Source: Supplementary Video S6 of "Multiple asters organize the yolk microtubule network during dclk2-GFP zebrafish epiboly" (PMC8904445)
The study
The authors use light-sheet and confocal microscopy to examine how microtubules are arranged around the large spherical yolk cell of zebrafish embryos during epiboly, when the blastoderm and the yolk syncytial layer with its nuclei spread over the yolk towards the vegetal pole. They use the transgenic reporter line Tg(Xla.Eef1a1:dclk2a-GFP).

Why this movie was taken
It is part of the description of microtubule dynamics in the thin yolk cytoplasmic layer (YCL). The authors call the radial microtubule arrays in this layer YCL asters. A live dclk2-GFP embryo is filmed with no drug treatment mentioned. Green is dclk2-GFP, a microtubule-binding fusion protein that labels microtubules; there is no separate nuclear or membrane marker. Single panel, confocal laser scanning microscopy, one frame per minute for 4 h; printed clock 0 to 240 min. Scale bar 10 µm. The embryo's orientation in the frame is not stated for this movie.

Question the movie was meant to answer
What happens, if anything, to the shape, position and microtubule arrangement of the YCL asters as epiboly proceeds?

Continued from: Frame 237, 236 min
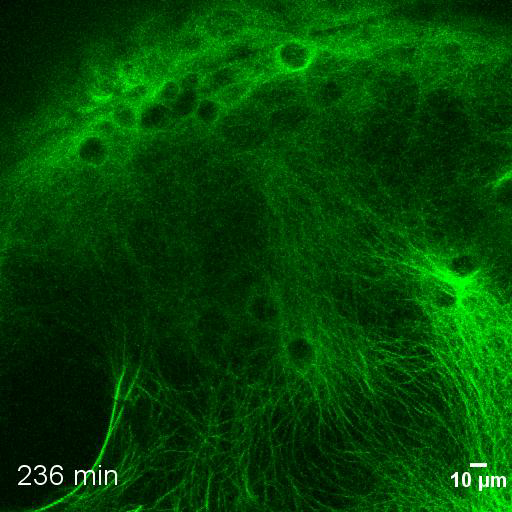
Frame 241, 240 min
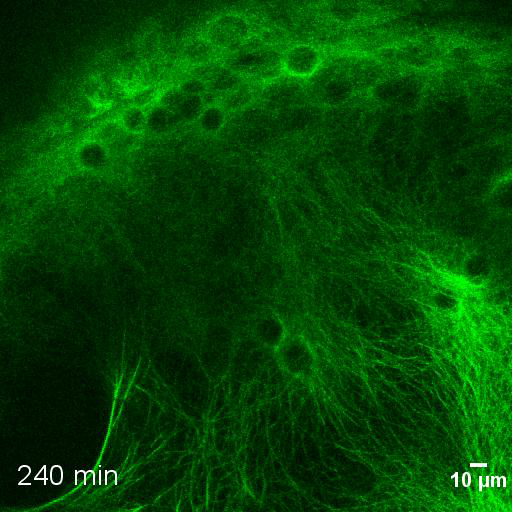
Nucleus-like rounds keep penetrating the arrays, and two of them now sit side by side at the head of the lower aster. The trailing one travels about 14 µm (3–4 µm/min) until it almost touches the round in the fork, which moves only about 4 µm. The slower round gains a dclk2-rich rim, perhaps because microtubules gather around it, though a different section could reveal it. The YSL-like band advances only 3–6 µm, so selective transport on top of bulk advance still fits best; local flow is not excluded.

In the dense array, the bright focus loosens into splayed bundles as its two flanking rounds separate by about 4–7 µm. The focus was therefore probably a transient gathering of fibres rather than a fixed organising centre.

The bundle beside the microtubule-poor gap frays a little further. Over 4 h, then, the asters stay recognisable at first, then deform, link and are remodelled as the YSL-like cytoplasm arrives. The two reached first, the upper and dimmest-earlier asters, have lost their cores and nearly all visible radial fibres, while the lower and dense arrays persist as one-sided fans. So asters disappear from view one after another in the order the cytoplasm reaches them, although one optical section cannot separate dismantling from burial.

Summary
In this dclk2-GFP embryo, the thin cytoplasmic layer over the yolk carries large microtubule asters. At 0 min, three complete arrays radiate from dclk2-rich cores about 33–42 µm wide beside a denser array. Single asters fade and return in place (2–3 min; about 34–93 min), which fits a curved layer shifting through the section better than disassembly. Gaps between fibres darken by 22–43 min, and by about 93–120 min the upper aster has roughly a third fewer, thicker bundles. The cores creep by unequal amounts, so the layer probably deforms locally, and a rounded gap in the microtubule sheet widens from about 44 to 80 µm (0–71 min). Hazy cytoplasm with dark rounds, very probably the YSL and its nuclei, appears from about 110 min and crowds the nearest asters by 157 min. The upper core is drawn out from about 120 min. Bundles then buckle, zip together and come apart (164–221 min), while some rounds move into the arrays at 2–7 µm/min. By 240 min the two asters reached first are nearly gone from view, and the lower and dense arrays remain as one-sided fans.

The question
The asters change in shape, position and arrangement. They first stay separate with slowly drifting cores (0, 43 min), then become sparser bundles around enlarging cores (93–170 min). As the YSL arrives, they become asymmetric, with brush-like or curled fibres (170 min), and they lose their cores and disappear from view in the order the YSL reaches them (188–240 min). The same sequence, from ring-centred aster to one-sided fan to loss, is seen in a whole-embryo movie of the study. The answer is incomplete: one section cannot separate dismantling from burial beneath the YSL, nor the asters' own movement from layer tilt or embryo motion. Timing links remodelling to the advancing cytoplasm but does not prove cause.

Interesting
The cores look like microtubule-lined pockets: a dclk2-rich shell surrounds a darker interior, and the lower one widens steadily from 26 to 42 µm (93–170 min). In cross-sections of another aster from this study, the sheet changes from flat to a half-sphere dipping into the yolk. Confidence in a pocket is fairly high; confidence in real widening here is moderate, because the section may shift. Z-stacks with a membrane marker would test it, and would show what fills the pocket.

Individual rounds move toward and into arrays while neighbours barely shift (188–240 min), one of them crossing the cord between two asters. YSL nuclei need intact microtubules to move vegetally [PMC12912265], so motor-driven transport is plausible. Confidence in nuclear identity and selective movement is fairly high, in mechanism low. Tracking nuclei and yolk granules together would separate transport from flow; blocking dynein, kinesin or nuclear-envelope linkers would test the mechanism.

The asters themselves may depend on the reporter. Doublecortin nucleates and stabilises microtubules in vitro [PMC7726794], and the usual yolk array is longitudinal [PMC12912265]. Coarsening before the YSL arrives could likewise be programmed, or reflect bundling by dclk2 or prolonged imaging. Confidence in coarsening is moderate, in its cause low. Tubulin staining of unimaged, non-transgenic siblings would test for artefact; cutting bundles with a laser and measuring recoil would test whether they bear tension as the cores stretch.

